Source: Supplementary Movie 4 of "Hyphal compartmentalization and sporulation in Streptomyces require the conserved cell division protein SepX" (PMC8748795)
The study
The authors study cell division in the filamentous bacterium Streptomyces venezuelae, which can form cross-walls in growing hyphae and closely spaced septa during sporulation. They test the roles of two membrane proteins, SepX and DynB, by deleting their genes and following the division protein FtsZ, which assembles into rings (Z-rings) at division sites.

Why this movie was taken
It shows the double mutant lacking both sepX and dynB (strain MB1111), carrying FtsZ-YPet; companion movies show FtsZ-YPet in the wild type and in the sepX mutant. Spores germinated in a microfluidic plate under flowing medium at 30 °C, with a switch to spent medium after 3 h to promote sporulation. Imaging usually began about 8 h after germination. Left: transmitted-light (DIC) view. Right: the same field, FtsZ-YPet fluorescence in grey (brighter means more FtsZ-YPet). The printed clock runs from 0 to 1160 min, apparently one image every 20 min. Printed labels name the growth stage and arrowheads mark sites chosen by the authors. There is a scale bar, but its length is not stated.

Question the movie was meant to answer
How do hyphae lacking both SepX and DynB grow and develop, and where and how does FtsZ localise over time?

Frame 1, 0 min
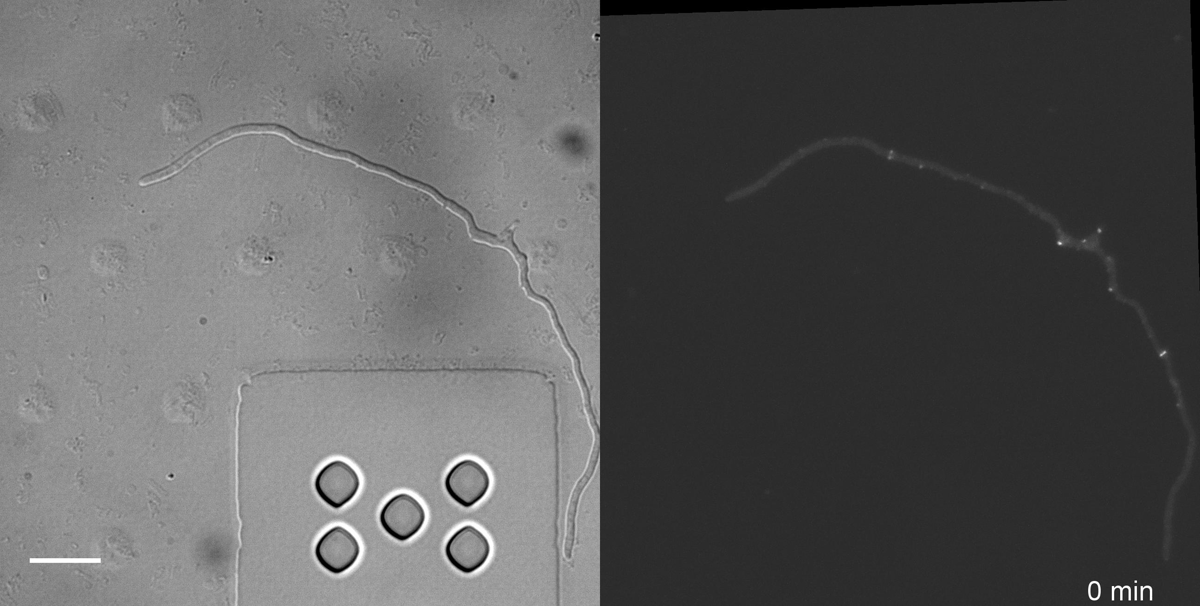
This is a young vegetative filament of *S. venezuelae*, probably one germinated spore with a hypha growing out on either side of the knobbly central region. In *Streptomyces*, hyphae extend by inserting new wall at their tips, and division is not needed for growth. FtsZ, a tubulin-like GTPase, polymerises under the membrane into Z-rings that direct septum synthesis. During growth, occasional rings make cross-walls that divide the hypha into connected compartments; during sporulation, ladders of regularly spaced rings cut aerial-type hyphae into spores. Membrane partners are thought to anchor and stabilise these polymers. With both SepX and DynB missing, the movie tests whether FtsZ can still form lasting, functional rings in either mode.

At this point the filament is vegetative, and FtsZ can still assemble locally. Most FtsZ-YPet is diffuse in the cytoplasm, with sparse, unevenly spaced foci along the older, inner hypha and near the centre, while both tip regions lack bright assemblies. One site on the left arm shows paired spots on opposite sides of the hypha, as expected for a ring seen edge-on, and the other arm carries a compact bright band. A single frame cannot show whether these structures persist or build a cross-wall.

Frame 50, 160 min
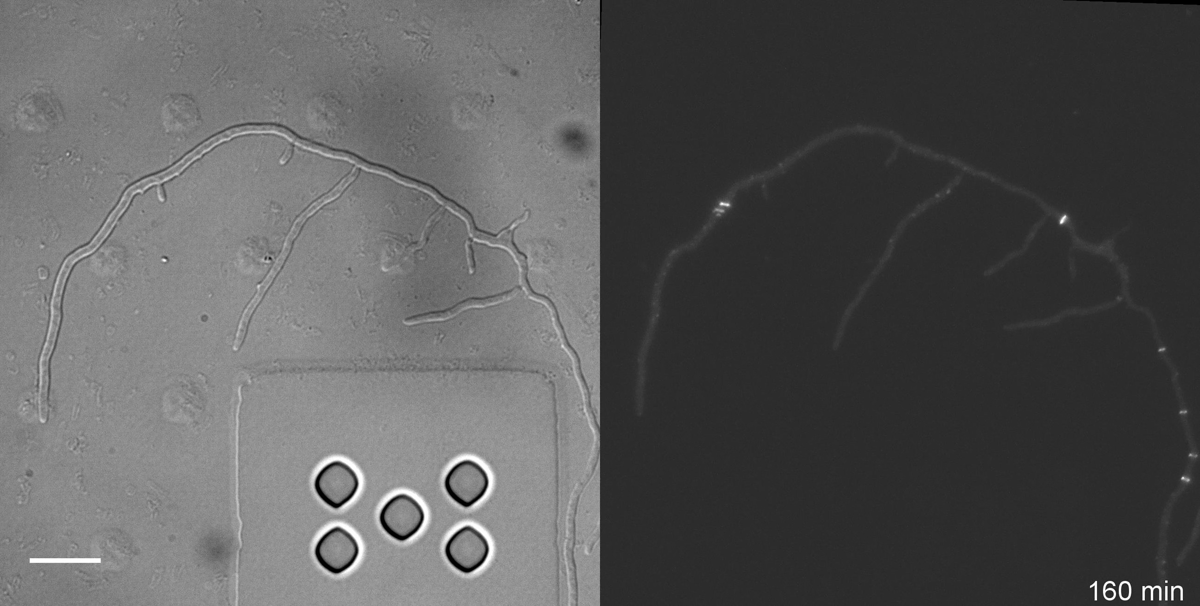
The double mutant grows vigorously: the left hypha extends at its tip and the other tip leaves the field, while new branches emerge behind the tips, beginning with two on the left arm by 20 min. Losing SepX and DynB therefore does not stop the polar growth machinery from extending hyphae or setting up new tips.

FtsZ also assembles, but its sites vary in lifetime. The paired spots seen on the left arm at the start are gone by 20 min, so that assembly was short-lived. A band beside the germination centre persists from 20 to 160 min. On the other arm the band present at the start also lasts throughout: it is carried outward during the first 100 min, in step with a newer band beyond it, and then holds its place. Because the two bands keep nearly the same spacing, the hypha itself is probably sliding or lengthening behind them, rather than the rings moving along it. Farther out on the left arm, a weak focus at 40 min is a bright band by 60 min, then a cluster of closely spaced bands by 160 min. The polymer there probably rearranges because it is poorly anchored, though remodelling at an active site is possible. Neither view establishes that any band has built a cross-wall.

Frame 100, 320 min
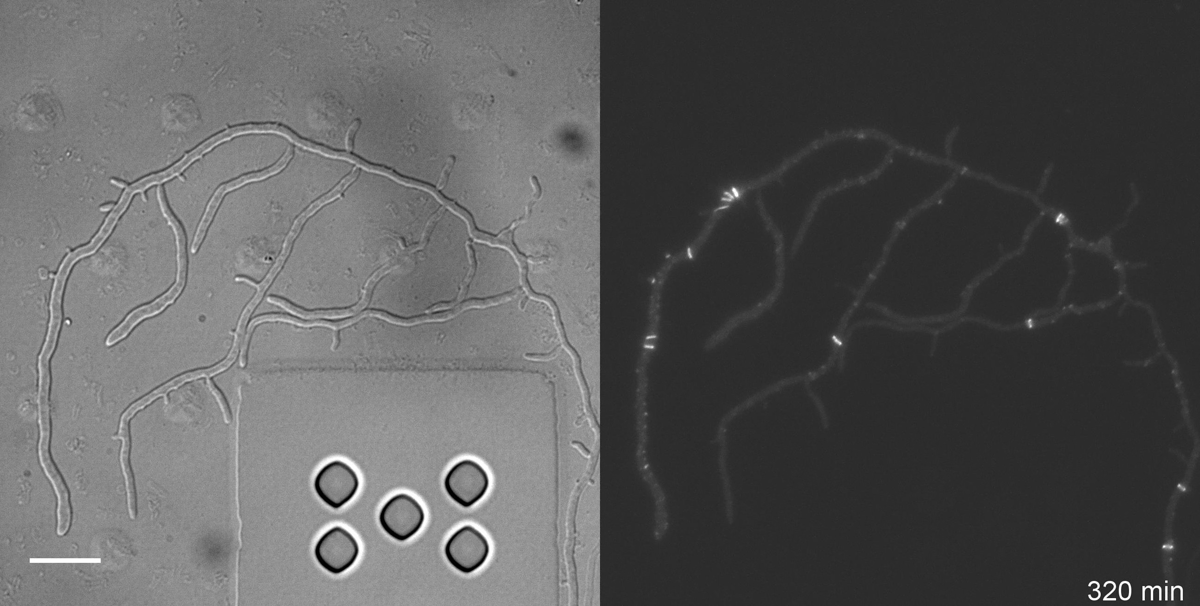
The double mutant keeps growing, but growth shifts from the main left tip to side branches. That tip slows steadily, advancing in the last 40 min only about half as far as in the first 20, while older branches extend and new ones emerge along the network.

As the left hypha slows, FtsZ-YPet becomes patchier and brighter there. The cluster fails to condense into a single ring: its parallel bands give way to a curled, spiral-like form by 240–260 min, then to a tilted, splayed set by 280 min that remains at 320. FtsZ can thus polymerise and persist, but probably lacks the anchoring that would align its filaments into one plane. Elsewhere assembly looks more orderly. A band appears farther out by 240 min and lasts, while weak foci beyond it become a close pair by 280 min.

The bands on the other arm near the centre mostly fade by 240 min, through either collapse or completed septation. No sporulation ladder has formed.

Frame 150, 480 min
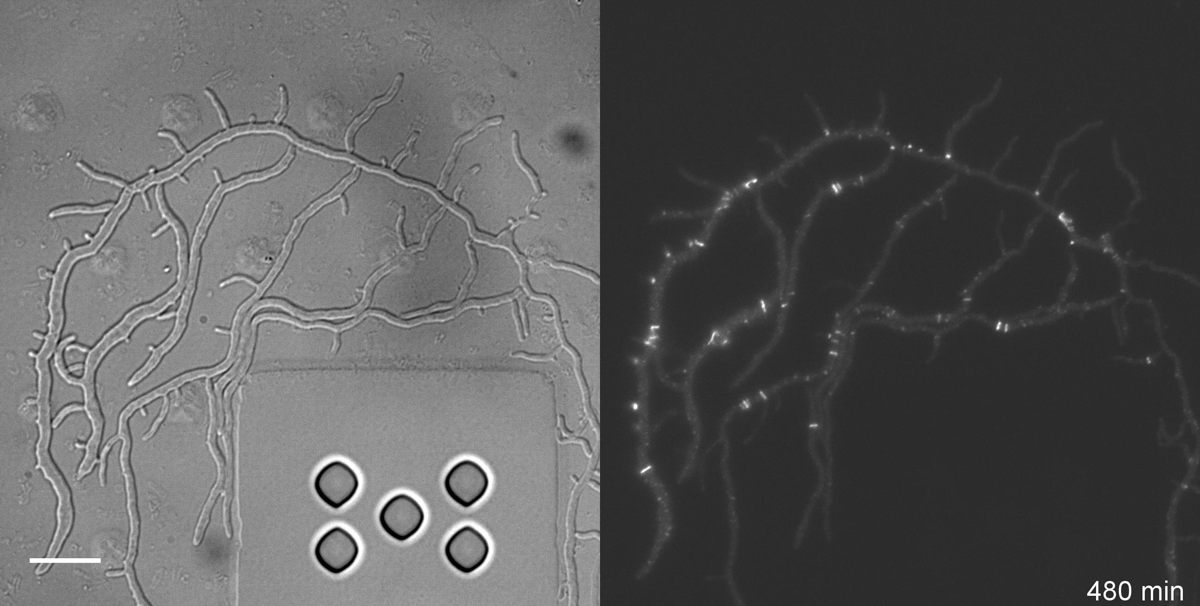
The double mutant keeps building its branching network, and unstable FtsZ assembly now spreads from the main hypha into the branches. The main left tip creeps forward while nearby branches extend roughly three times as far and new stubs emerge behind them, so polar growth still works.

Single sharp bands appear in two branches by 400 min, hold through 440, then become multiple, displaced bands by 480. FtsZ can therefore initially gather at one site, but probably lacks the membrane support to hold it there. The old splayed cluster smears along the hypha by 420–440 min and then breaks into dimmer pieces, while another branch develops a curled assembly. The more orderly assemblies noted earlier also failed to hold: the single band breaks into foci by 400 min and the close pair becomes irregular.

One exception, a tilted band behind the left tip, stays sharp from 340 to 480 min, so instability is not universal. Ring remodelling during septation could contribute, but cross-walls are not clearly resolved, and there is still no sporulation ladder.

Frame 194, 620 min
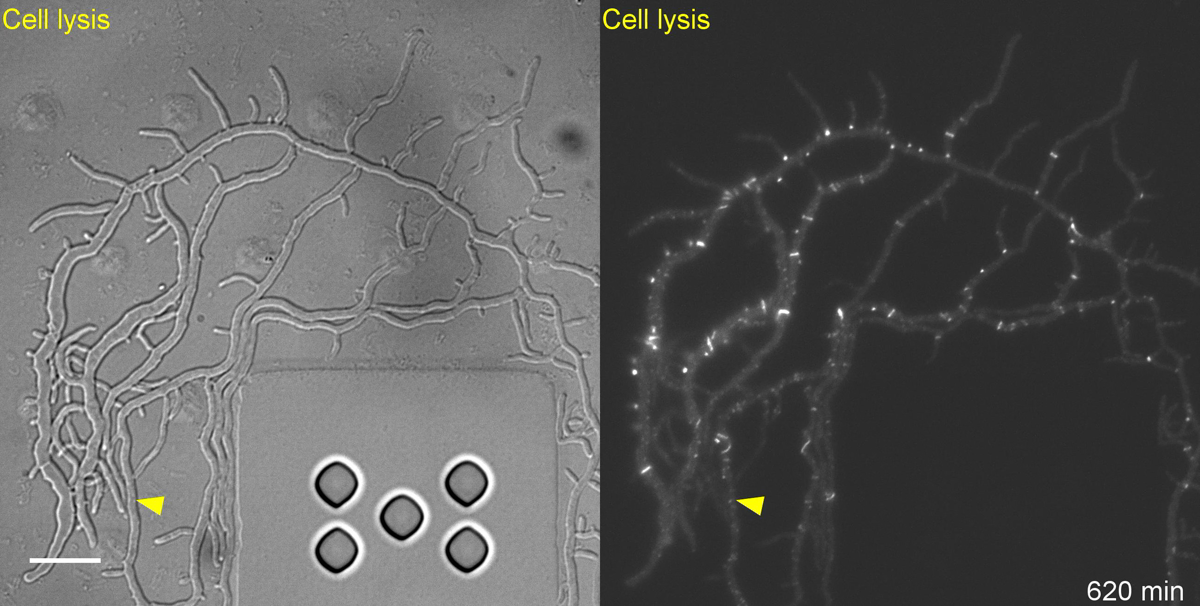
The double mutant still extends and branches, filling the lower left with a tangle of hyphae, but some of its cells may now be failing. The authors mark lysis in a branch, although that branch still has its outline and diffuse FtsZ-YPet here, so loss of contents is not yet evident.

Just behind the marked stretch, FtsZ reorganises repeatedly. Its cluster of bands shifts along the bend through 580 min, then becomes a curl with a trail of foci by 620. In a neighbouring hypha, one sharp band tilts by 520, curls by 540–560 and never regains a clean ring. Poorly aligned polymers could misdirect wall synthesis and weaken the envelope, but the movie does not show that this causes lysis; stress from spent medium is another possibility.

At least one vegetative ring works. At the long-lived tilted band behind the left tip, a straight line crosses the hypha in DIC, faint at 500 and clear from 520 min, exactly where FtsZ has stood since 340. The double mutant has therefore built a cross-wall there, about three hours after the ring formed, and the band stays on it to 620. Another band, seen at a hyphal crossing by 500, also stays. New bands reach the outer branches, without a sporulation ladder.

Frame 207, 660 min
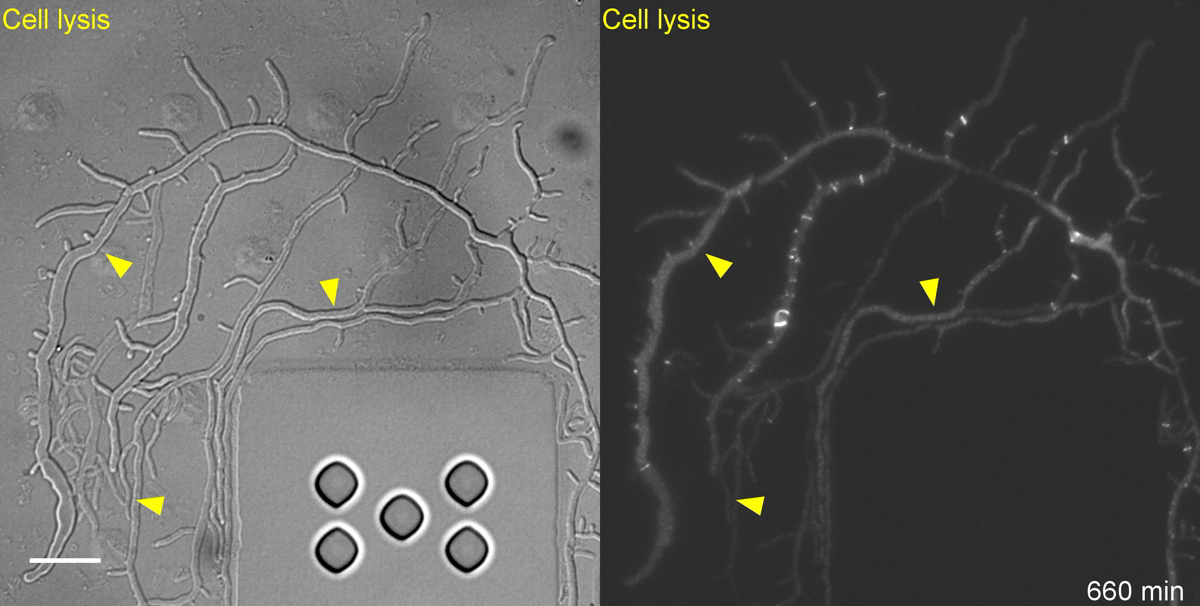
Large stretches of the double mutant collapse within one 20-min interval. At 640 min the newly marked hyphae still carry bright FtsZ bands, but by 660 the left hypha and the bundle beside the pillar block have narrowed and lost nearly all of them, leaving smooth, diffuse FtsZ-YPet. The protein there is not all lost; its polymers have come apart, probably as a damaged envelope costs the cell its turgor, membrane potential and GTP. Other hyphae fail further: the branch with the curled cluster fades to a pale ghost, and much of the lower-left tangle shrivels and dims, consistent with lost contents.

The cross-wall behind the left tip reports the pressure change. Straight at 640, it bows toward the older hypha by 660, as expected if that side lost turgor while the tip compartment stayed inflated. The FtsZ band on it remains, but dimmer.

Failure is regional. Upper branches keep sharp bands and two extend further, arguing against a uniform imaging or medium effect. Sparse cross-walls could let damage spread through long shared compartments; in another *Streptomyces* division mutant, fewer cross-walls were proposed to explain lysis of large hyphal segments [PMC7968930]. That link is inference here.

The crossing band I called stable doubles by 640 and becomes a bright horseshoe in a surviving hypha. Misplaced septation remains only a possible cause of lysis.

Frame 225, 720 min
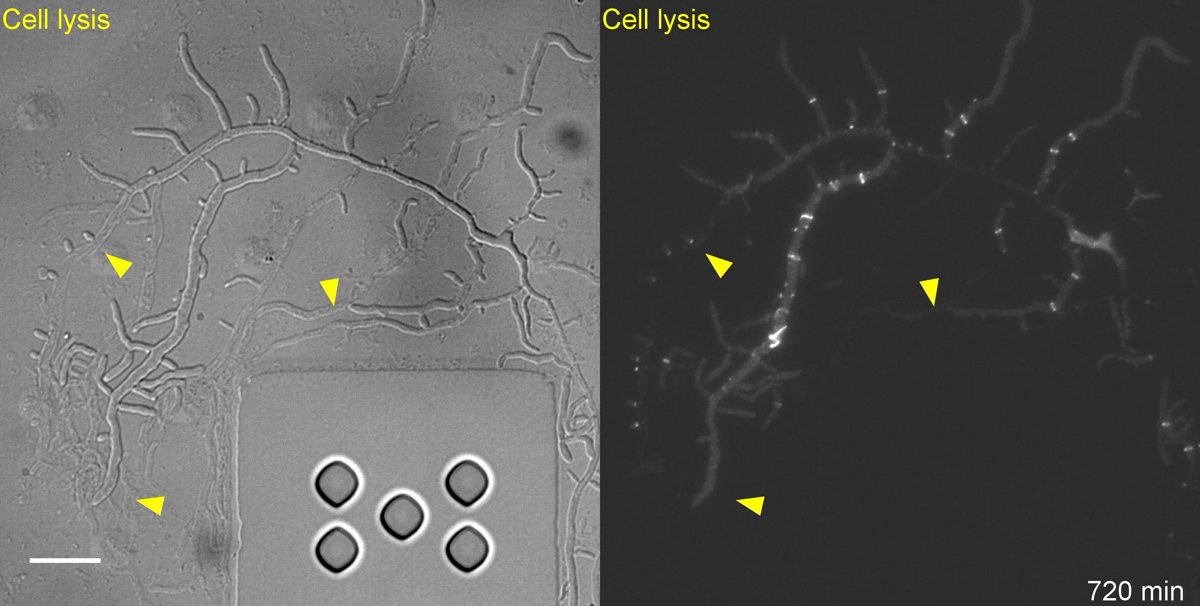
Lysis in the double mutant now runs to completion, and compartments fail one at a time. The left hypha, already stripped of most FtsZ polymers at 660 min, keeps its diffuse FtsZ-YPet through 680, then loses about half of it by 700, but only up to the cross-wall at the long-lived tilted band. Beyond it, the tip keeps its signal unchanged, and the wall still bows away from it, until the tip too empties by 720, leaving a faint ghost. This vegetative cross-wall was therefore a working seal that delayed loss of the tip's contents. Polymer loss preceded leakage in the older hypha by about 40 min. Small foci surviving along the ghost probably sit in side stubs that were sealed off. The bundle by the pillar block also empties, but one stretch nearer the centre survives.

The neighbouring hypha extends and sprouts many branches by 700, so the medium still supports growth. Its FtsZ remains disordered: the horseshoe splits into bands, then becomes a jagged zigzag, although sharper bands strengthen upstream.

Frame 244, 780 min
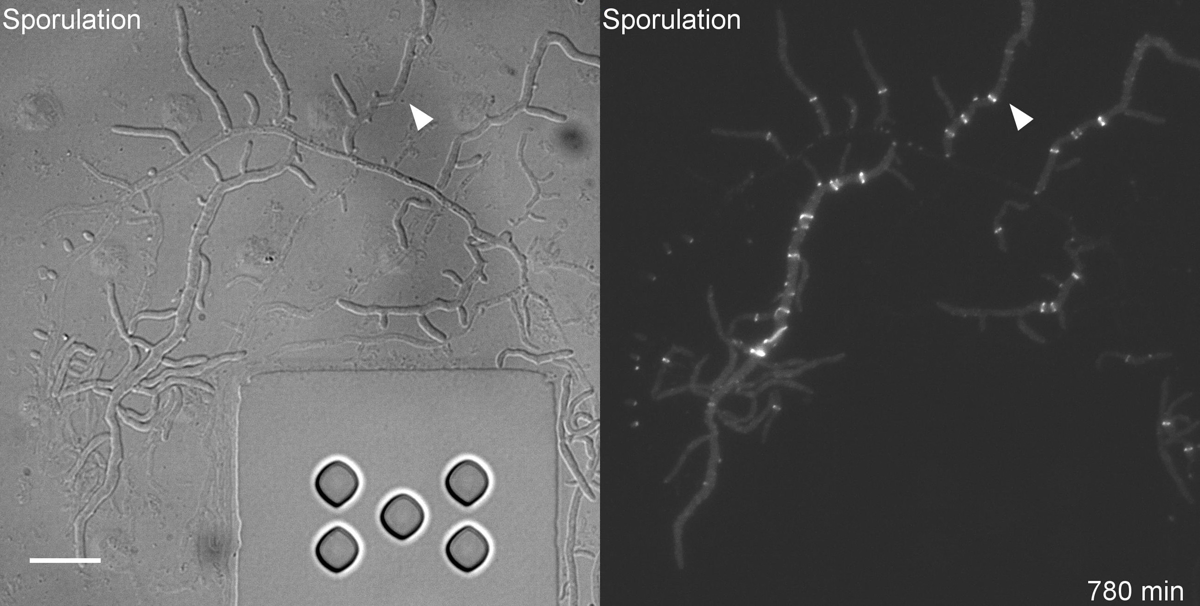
Lysis claims the oldest parts of the double mutant while younger compartments survive, and sporulation may be starting. The proximal arc of the left hypha loses most of its diffuse FtsZ-YPet by 740 min, and the germination centre, which has been fading since 700, is down to about half by 740 and nearly empty by 760. Several side branches outlive these parents and retain FtsZ bands near their bases. This strengthens the case that other cross-walls also seal, though walls at these branch bases are not resolved.

Growth continues: the neighbouring hypha's tip and branches extend, and the surviving stretch near the centre sprouts new branches. In that neighbouring hypha, the FtsZ zigzag stretches into a bright filament along the cell axis with a dense mass at one end, so it moves further from a ring, while bands upstream hold their places.

The authors now mark sporulation in an upper branch. A strong band has appeared there, and weak foci speckle its outer part, probably early sporulation-associated FtsZ assembly. Their irregular spacing is not yet a ladder.

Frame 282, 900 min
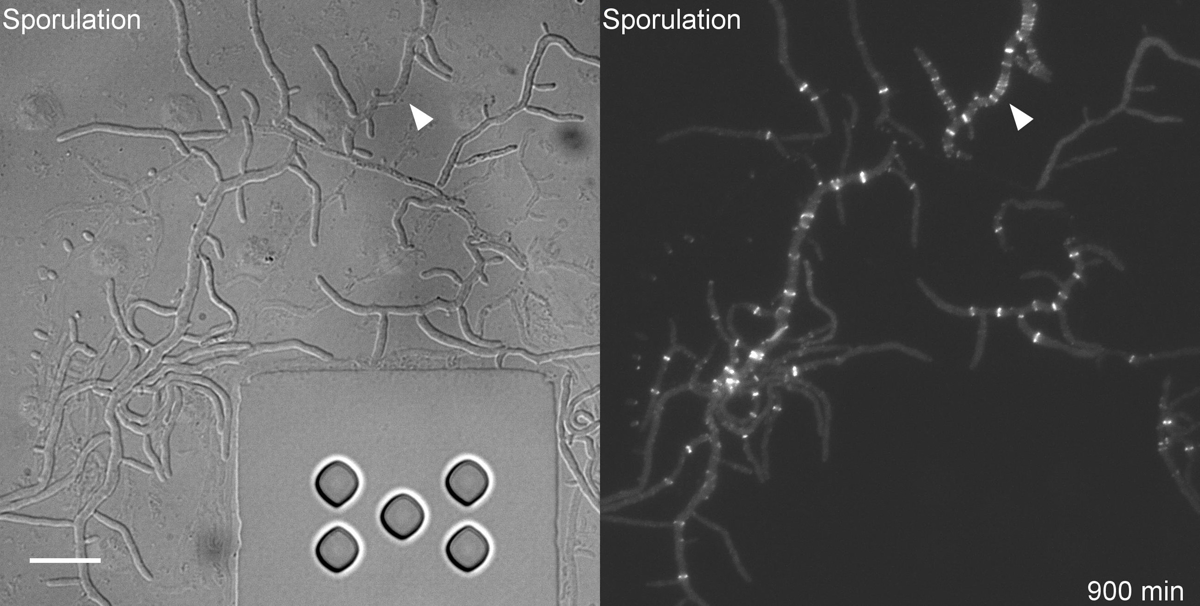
The double mutant now enters sporulation-type division, so FtsZ can still switch to multi-ring assembly without SepX and DynB. In the marked upper branch, scattered foci give way to closely spaced bands by 840–860 min, and the pattern spreads into the side branch on its left by 860–880 and the short one on its right by 900. This supports the earlier reading of those foci. The ladder is imperfect, with uneven brightness and spacing and some tilted bands, probably reflecting weak anchoring. No spore constrictions are resolved yet. Neighbouring branches keep single bands and growing tips, so the switch is local, perhaps confined by cross-walls.

The upper-right hypha instead loses all its bands between 840 and 860 min but keeps diffuse FtsZ-YPet, resembling the polymer collapse that preceded lysis earlier. The axial filament's dense end fragments into a cluster of foci, some probably in overlapping branches, while the surviving stretch near the centre gains separate bands as it branches.

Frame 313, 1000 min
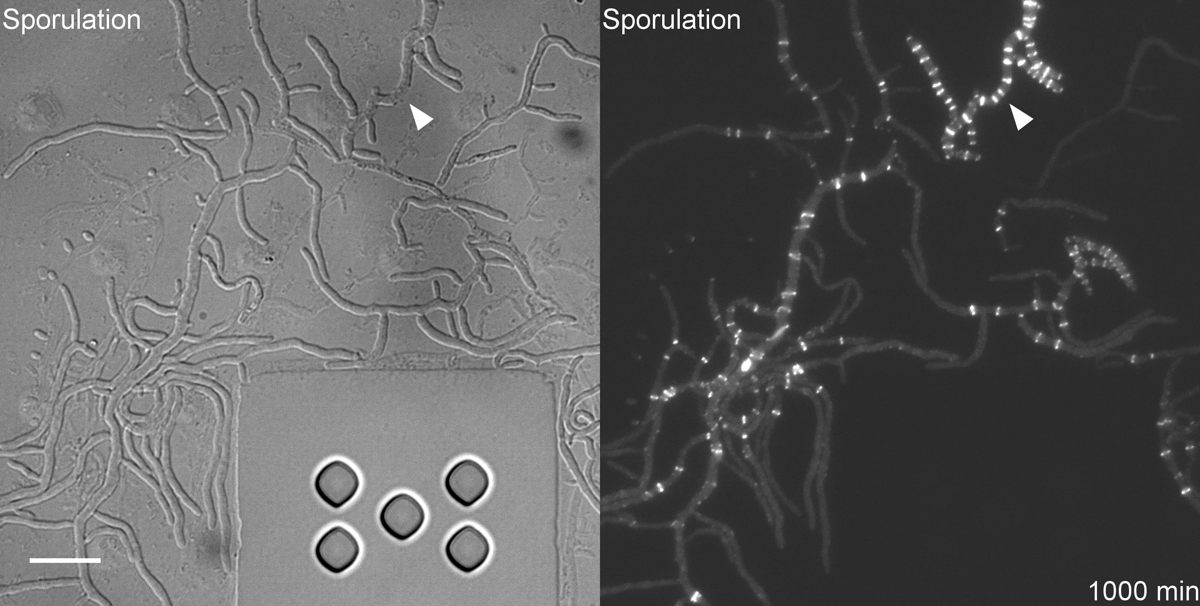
The double mutant consolidates its sporulation-type division. In the marked branch and its side branches, uneven FtsZ bands brighten and sharpen into dense ladders, most clearly from 940 min, probably as FtsZ is recruited from the cytoplasm and loose polymers condense into rings. A second ladder arises independently in the hooked end of the surviving stretch near the centre: new bands appear around 920–940 and crowd that end by 980–1000. Two bands farther back in the same stretch barely move throughout, so FtsZ can hold position without SepX and DynB. Spacing and tilt remain irregular, and no spore constrictions are resolved, so completed septation is unproven.

The upper-right hypha bears out the lysis warning: its diffuse FtsZ-YPet has begun to fall by 900, about 40 min after its bands vanished, and then fades gradually, to less than half by 940 and about a quarter by 1000. It leaks more slowly than the left hypha, which emptied within 40 min, so the envelope damage there was probably smaller.

Vegetative growth persists alongside sporulation: tips lengthen at the left and beside the pillar block, while new bands form throughout the lower-left tangle.

